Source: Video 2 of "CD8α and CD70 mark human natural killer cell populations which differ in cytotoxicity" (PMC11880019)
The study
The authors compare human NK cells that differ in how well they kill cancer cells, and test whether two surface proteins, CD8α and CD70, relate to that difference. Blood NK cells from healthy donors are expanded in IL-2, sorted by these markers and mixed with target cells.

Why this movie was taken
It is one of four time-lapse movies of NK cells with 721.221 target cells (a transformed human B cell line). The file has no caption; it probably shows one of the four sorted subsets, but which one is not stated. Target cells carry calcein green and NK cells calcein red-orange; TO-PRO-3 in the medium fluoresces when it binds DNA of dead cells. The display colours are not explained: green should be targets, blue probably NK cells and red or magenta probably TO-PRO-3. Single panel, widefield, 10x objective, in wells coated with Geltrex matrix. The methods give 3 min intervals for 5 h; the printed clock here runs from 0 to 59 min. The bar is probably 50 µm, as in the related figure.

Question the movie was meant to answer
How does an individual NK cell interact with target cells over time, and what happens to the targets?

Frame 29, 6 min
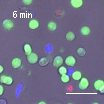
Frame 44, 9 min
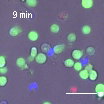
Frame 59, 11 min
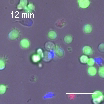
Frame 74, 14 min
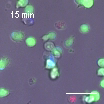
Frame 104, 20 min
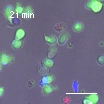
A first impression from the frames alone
Two probable victims of one NK cell end in different states: one nearly calcein-free and swollen, one dimly calcein-positive and unswollen. Seen: the ghost beside the cluster is grey, about 19 µm wide and often shows concentric outlines (35-56 min). The cell lying apart looks grey at 12-18 min, but from about 24 to 59 min it carries a weak, steady calcein signal at roughly normal size. Neither clearly stains with TO-PRO-3. Established: a large unrepaired perforin lesion should empty calcein and admit DNA dye, whereas calcium-triggered membrane repair can reseal cells after a small hit. Inference: the apart cell may have been hit sublytically and resealed, keeping or regenerating some calcein, while the other lysed osmotically. If so, calcein loss alone would overcount kills. An identity swap around 20-24 min or a focus change could mimic this.

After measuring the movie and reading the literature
Two killed targets keep different amounts of dye
Of two target cells attacked by one natural killer cell, one stays faintly green for 48 minutes and the other is almost empty; both look swollen, neither clearly takes up the death dye, and partial versus near-complete dye loss was already described in 2010.

What cannot be tested comes first: nothing in this compressed, cropped hour shows whether a membrane closed or a cell survived.

A natural killer cell attacks two B-cell targets. The source paper's Fig 5B shows the same field and labels them kills 1 and 2, in the CD8α-CD70+ row. The first reader proposed that victim 1 kept or regained calcein and its normal size, perhaps by resealing, while victim 2 burst.

The core contrast is real for this one pair. Victim 1 holds about 19 units of calcein at 36-60 min, victim 2 about 9, empty areas about 0. With disc position and size varied, the cells stay separate at 8 of 9 times; the exception is 51 min, when live cells touch the ghost. Neither clearly takes up TO-PRO-3, although red debris shows that the channel works.

Two parts fail. Victim 1 did not regain calcein: it was 27-30 at 12-18 min and about 20 later. It looked grey because every channel was brighter. Nor is it clearly unswollen: a faint rim lies about 21 µm across, against about 19 µm for the ghost and 16-18 µm for intact neighbours, but focus differs between the cells and single-frame fits vary. A swap of identity is unlikely.

Relative to intact neighbours, victim 1's calcein was flat in two of three comparisons and fell slightly in the third. Little leaked. Among nine victims in four movies, it is the only one with a steady residue near 0.3 of live cells and no red. This speaks for retained dye, behind a closed membrane or bound in the cell body. But the ghost and the second NK cell's victim, with little calcein left, also lack red, so dye exclusion does not identify a sealed cell. The two victims also started at different brightness.

Unequal victims occur in 3 of 3 other movies: in Video 3 a dim residue fades as red rises, and in Video 4 one victim reddens from 12 min while another has almost no red by 51 min.

The paper scores death as green to grey, then red, and in the passages read does not analyse residual dye. Partial versus near-complete calcein loss in NK-killed targets was described among 117 kills in 2010 (PMC2980494). What remains new is one cell with an unusually stable residue. Overcounting of kills is a fair question in principle, but it was not shown here; raw data to 5 h and a second impermeant dye would test it.

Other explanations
1. Hit, then resealed (first reader). FOR: near-flat ratio to two neighbours for about 40 min, TO-PRO-3 exclusion, outlier among 9 victims. AGAINST: no calcein regain, faint swollen rim, no shape recovery; the near-empty ghost and the second NK cell's victim (residue about 0-0.1) also lack red, so exclusion does not single out a sealed cell here; one neighbour comparison shows a slight fall (p=0.034). About 15%.
2. Dye bound or trapped in the body of a dead permeable cell: a possible mechanism for the best explanation, not a separate outcome. FOR: green core narrower than the rim. AGAINST: colour sampling too coarse to localise. About 30% as mechanism.
3. Unequal starting dye. First victim brighter before attack (G +147, saturated, NK overlap; second +118 to +127). Could explain part; not quantifiable.
4. Identity swap at 20-24 min. AGAINST: constant position beside debris. About 7%.
5. Focus or neighbour glow. Focus explains the grey look and part of the size impression. Glow falls to 0.2-0.4 by r=10 px. About 5% for the calcein difference.

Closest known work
PMC2980494 (opened), nearest: calcein in NK-attacked targets drops either >75% at once with no or little further leak and rapid swelling and bursting (about 30% of 117 killing events), or partially with slower leak, about half of these with blebbing. Same: two graded calcein outcomes in single targets. Differs: HEK 293T targets; not two victims of one NK cell in the passages read. Left as new: only one cell whose partial residue hardly leaks for 48 min without TO-PRO-3.
PMC3464457 (opened): calcein curve as a measure of death rate.
PMC8410835 (opened): reversible sublethal CTL hits in melanoma; abstract calls killing of B lymphoma cells a yes/no process.
PMC13396504 (opened): membrane repair reduces NK and CAR-T killing; no calcein residue in passages read.
PMC8008054 (opened): 721.221 targets, same dyes, serial killing.
PMC9288431 (not opened): commentary citing ESCRT repair after T cell attack.
PMC6122987 (not opened): serial engagement.

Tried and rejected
Calcein regain after 24 min: rejected. 'Unswollen': not supported, though size is uncertain. Neighbour glow: rejected. Identity swap: unlikely. Perfectly flat calcein: narrowed, because one of three neighbour comparisons shows a slight fall. A special lack of TO-PRO-3 in this movie: no claim, because Video 4 has a victim with almost no red by 51 min and display scaling is unknown. Automatic edge fits of the ghost failed against touching neighbours and were not used. In red-stained victims the calcein index goes negative because red subtracts from it, so late residues there are lower bounds.

